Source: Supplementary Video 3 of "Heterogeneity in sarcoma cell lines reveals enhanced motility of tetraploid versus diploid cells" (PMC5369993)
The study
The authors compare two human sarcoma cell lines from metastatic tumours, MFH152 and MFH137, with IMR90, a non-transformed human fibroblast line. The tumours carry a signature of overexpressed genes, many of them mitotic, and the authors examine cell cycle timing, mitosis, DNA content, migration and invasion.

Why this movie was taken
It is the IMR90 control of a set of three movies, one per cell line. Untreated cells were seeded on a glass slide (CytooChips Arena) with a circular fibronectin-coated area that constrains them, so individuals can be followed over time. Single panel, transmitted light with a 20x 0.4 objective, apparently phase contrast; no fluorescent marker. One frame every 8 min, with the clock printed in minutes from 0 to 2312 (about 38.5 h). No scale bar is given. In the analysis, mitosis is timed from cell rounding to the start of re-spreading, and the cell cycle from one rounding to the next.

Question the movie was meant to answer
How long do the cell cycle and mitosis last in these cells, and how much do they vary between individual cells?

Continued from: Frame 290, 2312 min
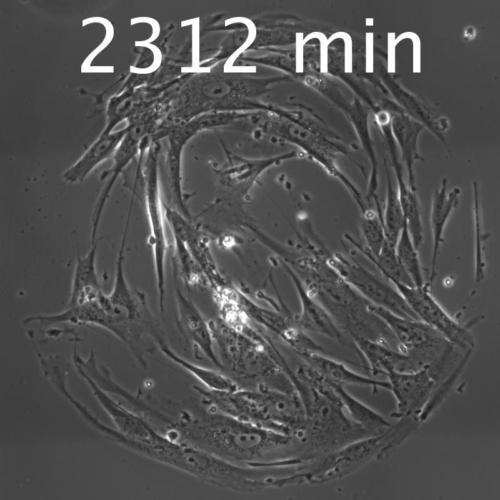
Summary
IMR90 fibroblasts alternate between adhesive migration and brief mitotic rounding. In interphase, integrins hold them to fibronectin while actin assembly probably advances the front and myosin II pulls in the rear. At mitosis, Cdk1 activity is known to weaken adhesions (PMC6122981, PMC9106588) as the cortex stiffens; its loss lets daughters re-spread.

Over the first 4 h, compact cells attached, flattened and polarised without a clear division; one attached only by 416 min. About nine mitoses then ran from 296 to 840 min, with one more at 936–976. For roughly the next 11 h I saw no division; cells crawled, reversed direction, tore tails and aligned around the island's margin and across its interior. Mitoses resumed at 1656 min, were frequent from 1800 to 2040, about sixteen in all including a few without resolved daughters, and ended by about 2060. The island became much more crowded, and the cells ended as curved, overlapping streams around a sparse centre, still migrating.

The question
The movie answers this partly. Mitosis can be timed: divisions took about 25–80 min from rounding to re-spreading, most of them 30–55. Examples are 552–584, 664–704, 944–976, 1656–1688 and 1808–1840 min at the short end, and 296–368, 448–512 and 768–832 at the long end. This fits other human lines, where mitosis averages about 45 min, varies little and barely tracks cycle length (PMC5077699). The 8-min interval and crowding blur small differences, and daughters of one division need not re-spread together.

Cell cycle length is not measured here, because I followed no lineage through two roundings. The two groups of divisions are centred about 22 h apart, suggesting roughly a day, but this population-level spacing cannot give variation between cells. Frame-by-frame tracking might recover it.

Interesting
Divisions fell into two groups separated by a long quiet period, although the cells were not deliberately synchronised as far as stated. Detachment and reseeding may have partly aligned their cycles. I am fairly sure of the grouping, since every frame was searched, but unsure of the cause. A FUCCI reporter with lineage tracking, started at different times after seeding, would test it.

Not every round cell was mitotic. One stayed spherical for about 28 h, rode on its neighbours and vanished at 1720–1752 min without daughters, so it probably died. A rounding-only count would misread it; a DNA label and a death marker would separate the two.

Torn tails persisted and changed shape for hours, and one collapsed abruptly at 1664–1672 min. They may be anucleate fragments with working actin. I am fairly sure of the tearing, less of their content. Nuclear and F-actin labels, with myosin II inhibition, would test both content and mechanism.

Cells aligned into arcs and some moved counterclockwise, but others crossed the flow. Confinement and neighbour contacts may guide them without full collective rotation. I am confident of the alignment and unsure about handedness.

